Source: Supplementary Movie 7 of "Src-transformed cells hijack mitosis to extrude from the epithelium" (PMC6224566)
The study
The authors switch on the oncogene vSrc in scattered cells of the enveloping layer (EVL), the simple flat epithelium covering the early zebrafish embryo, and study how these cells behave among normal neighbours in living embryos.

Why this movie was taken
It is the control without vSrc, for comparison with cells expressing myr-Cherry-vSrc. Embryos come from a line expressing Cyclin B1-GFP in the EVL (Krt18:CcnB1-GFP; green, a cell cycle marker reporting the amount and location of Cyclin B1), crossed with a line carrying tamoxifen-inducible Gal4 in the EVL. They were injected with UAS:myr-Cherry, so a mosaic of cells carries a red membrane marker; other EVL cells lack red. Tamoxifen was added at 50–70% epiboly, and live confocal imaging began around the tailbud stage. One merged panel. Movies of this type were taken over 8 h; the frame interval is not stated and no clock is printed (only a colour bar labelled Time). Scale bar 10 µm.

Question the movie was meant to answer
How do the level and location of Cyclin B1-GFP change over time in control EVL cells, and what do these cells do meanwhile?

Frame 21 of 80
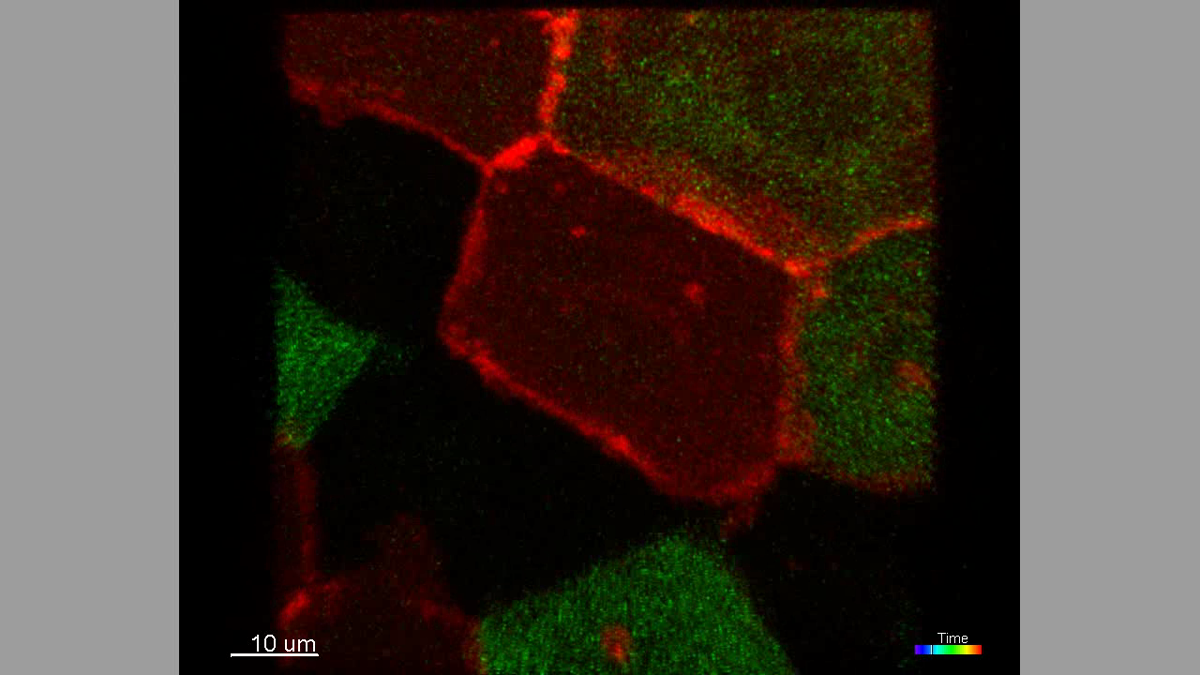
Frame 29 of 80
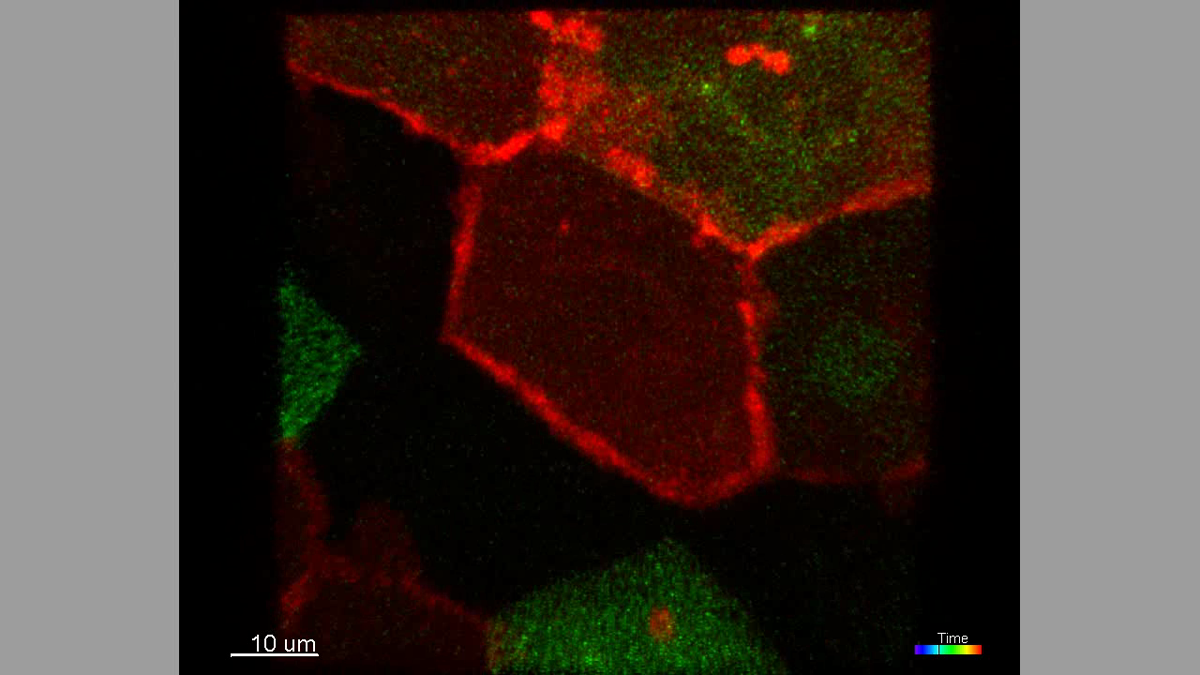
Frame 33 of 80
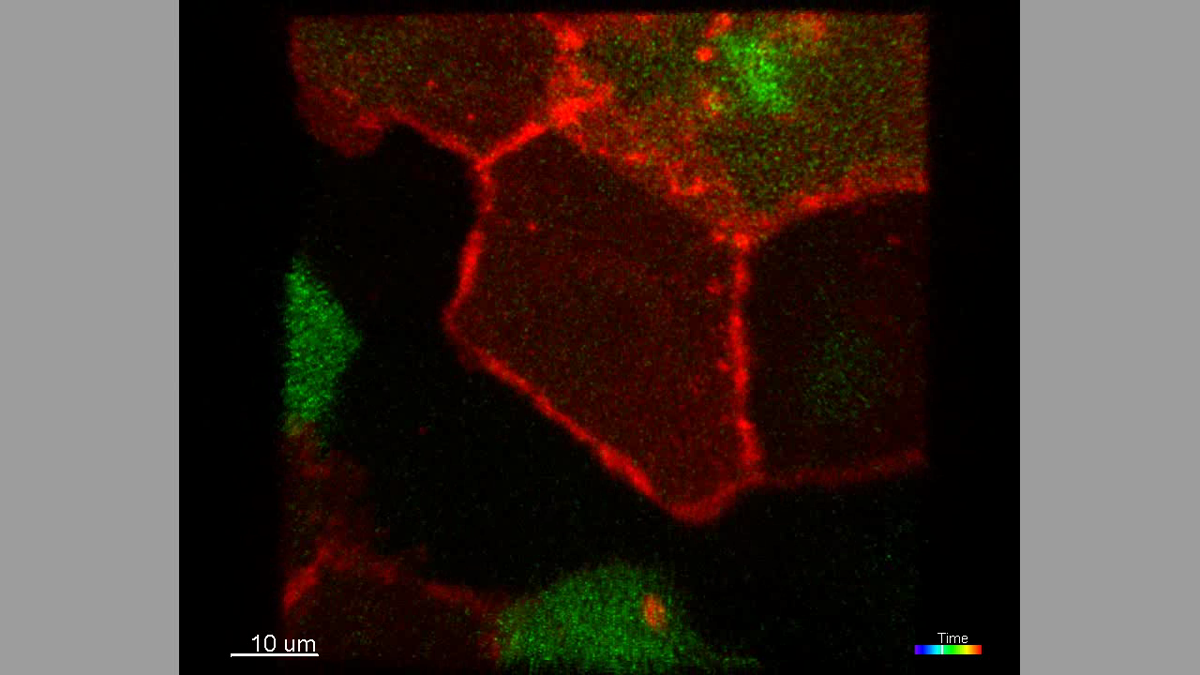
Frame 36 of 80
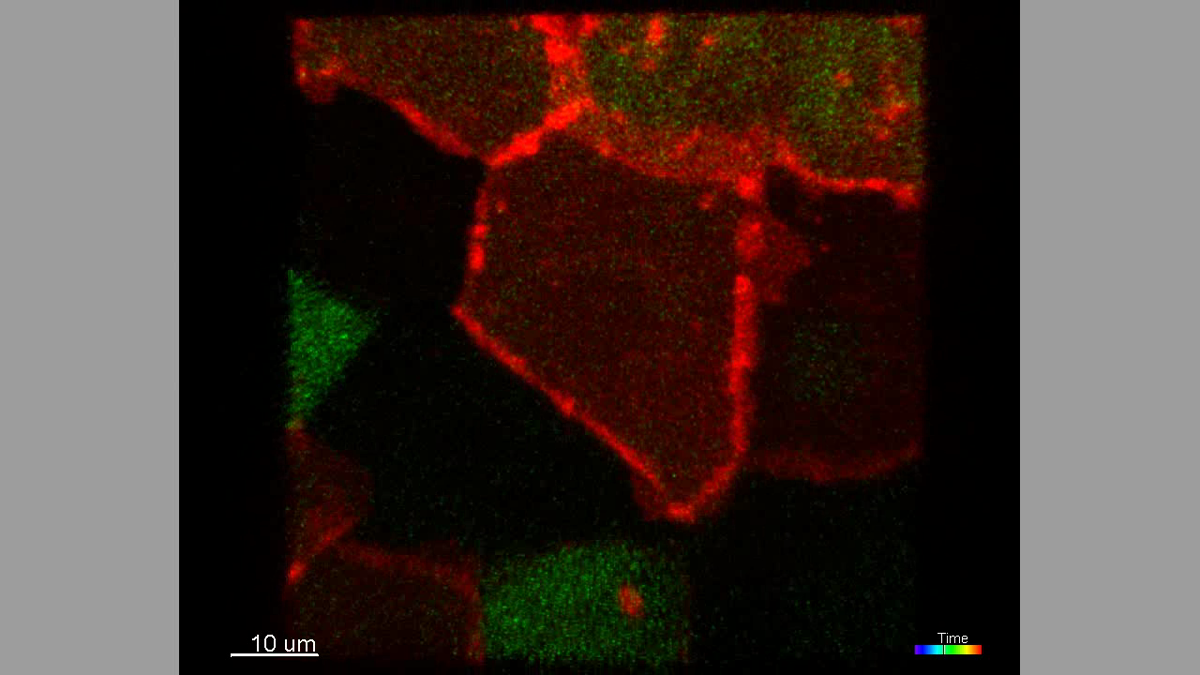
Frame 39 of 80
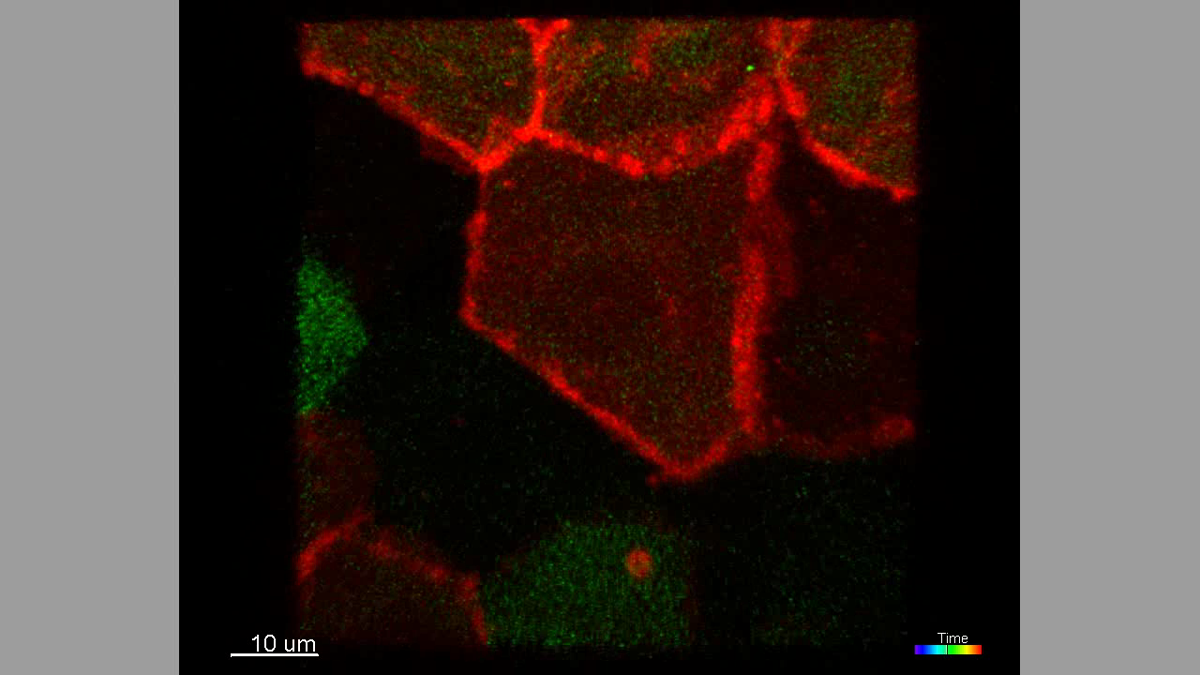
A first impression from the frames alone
Cyclin B1-GFP is lost mainly during and after cleavage, not before it. Seen: in the central cell the mean reporter hardly changes from frame 75 to 77. Both lobes still hold it as the furrow closes at 78, and the lower daughter has lost only about a third by 80. The upper cell furrows from 36 to 39 and its daughters fade until about 50. The right cell retracts abruptly at 21 and fades over about 24-29; the lower cell retracts at 32-33 and fades until about 45. Established: Cyclin B1 is normally destroyed from metaphase and is low by cytokinesis. Inference: EVL cells may cleave with a large undegraded pool, or krt18-driven reporter may exceed APC/C capacity, or the GFP may outlast Cyclin B1. This matters because residual reporter in vSrc cells would not by itself mean mitotic arrest.

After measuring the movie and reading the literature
Cyclin B1 reporter outlasts cleavage in fish skin
In seven dividing surface cells from two zebrafish embryo movies, a fluorescent Cyclin B1 marker was still clearly present as the cell pinched in two, at about half to two thirds of its peak where this could be estimated, and then faded over roughly an hour.

What could not be tested comes first. These movies have no chromatin marker, full-depth data or endogenous Cyclin B1, so they cannot show how much reporter is left at anaphase, nor whether the GFP is intact Cyclin B1.

What is seen is simple. In 7 of 7 dividing EVL cells, four in Movie 7 and three red-negative ones in Movie 8, Cyclin B1-GFP is still present as the cell cleaves. Two of the seven are cut by the image edge.

The first reader's stronger wording, that loss comes mainly during and after cleavage and not before it, holds well only for the central cell, where 93% of peak remains at frame 77, 69% as the furrow closes and 44% at the end. In four cells a third to a half is gone by the furrow. The upper cell, which had looked constant in small boxes, falls from 48.8 at frame 32 to 31.0 at 36 and 24.5 at 37 in a wider polygon. Movie 8's upper-right cell has 68% left just before its furrow and 57% at it. The two cropped cells show no clear prior loss but are poor evidence. A fair summary is that about half to two thirds remains at cleavage, and the cytoplasm then falls with a half-time of 20-35 min. In four cells the daughter nucleus outlasts the cytoplasm; in the right cell the cytoplasm falls from 43 to 9 over frames 22-30 while the nucleus falls from 44 to 25.

Bleaching and red leakage do not explain this. The favoured account, inferred and not tested here, is ordinary mitotic-exit proteolysis running on into G1 in cells that go from metaphase to separated daughters in about eleven minutes (Fig. 3e), sampled every six. Extra transgene, changing cell thickness and GFP fragments may lengthen the tail.

The nearest opened paper, PMC6706241, already shows Cyclin B1 degradation continuing through anaphase, and PMC4197439 says cells enter anaphase with substantial Cyclin B1. What is left as new is a descriptive case: this reporter, in this tissue, outlasting cleavage.

The source paper says it is 'degraded during division', shows faint daughters in Fig. 4a and draws pale green through cytokinesis in Supplementary Fig. 8B; Supplementary Fig. 6C shows only arrested cells. It gives no decay curve. Its phase definitions and vSrc conclusion are little affected: a vSrc cell stays bright by eye for over five hours, far longer than the residual in daughters.

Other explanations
1. Thickening of rounded cells hides earlier loss (15% as main cause; likely as a contributor). For: compact lobes; 4 of 7 do show earlier loss once wider polygons are used. Against: central daughters still hold 44% after re-spreading at f80; the right daughter is bright while flat at f22-24. Needs full-depth data: not available.
2. Transgene exceeds APC/C capacity (contributor, 30%; untested). For: krt18-driven extra copy. Against: founders chosen for no overexpression phenotype; no dose series.
3. GFP remnant or N-terminally trimmed fragment outlasts Cyclin B1 (40% for the nuclear tail, 10% for the whole; untested). For: late pool is nuclear and slow (4 cells). Against: cytoplasmic GFP itself disappears.
4. Cells cleaving with active Cyclin B1-Cdk1 as special EVL biology (5-10%; untested, no activity or endogenous protein measured).
5. Bleed-through, bleaching or display drift (below 3%): low red leakage, and neighbours stay bright.
6. Extrusion or death rather than division for the cropped cells. Right: condensed pool at f16 and a G1 nucleus after (below 5%). Lower: new straight border only (10%).

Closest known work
Nearest, PMC6706241 (opened, passages; eLife 2019). Same: Cyclin B1 keeps being degraded during anaphase in Drosophila, mouse and human cells, with a cytoplasmic pool to about 4 min after anaphase onset in Drosophila follicular epithelium; it cites 32% of metaphase level at anaphase entry in DLD-1. Differs: there it is undetectable around the anaphase-telophase transition; here a transgenic reporter lasts past cleavage by tens of minutes.
PMC4197439 (opened, passages). Same: cells 'enter anaphase with substantial amounts of cyclin B1 remaining' and B-type cyclins continue to be degraded through G1. Differs: HeLa, and it states that the rest must be degraded for cytokinesis.
PMC3851588 (opened, passages): inducible cyclin B1-EGFP in HeLa and the order in which pools disappear; no embryo or cleavage kinetics in the passages read.
PMC11445581 (not opened, abstract only).
LEFT AS NEW: only the descriptive case, this reporter in zebrafish EVL (7 cells, 2 movies), with its post-cleavage time course and nuclear tail (4 cells). No such report surfaced in checks.

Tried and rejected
Small fixed boxes for the upper cell suggested no loss before the furrow; a wider polygon went against this and replaces it. Lower-cell half-maximum segmentation: falls before the furrow through area changes and spills into neighbours after about f41; only the box mean is used, with caution. Cropped left green cell as bleaching control: its fixed box is spoiled by movement. Nuclear contrast in the central cell at the start of the movie: visible by eye but nuclear and ring boxes barely differ (15.8 vs 12.9 at f1), so it is not counted. Upper-left cell of Movie 8: nuclear coordinates missed the nucleus after f62; nuclear tail taken by eye from a check. vSrc boxes after f26 missed the cell and are discarded; later persistence is by eye. Movie 5: no Cyclin B1.

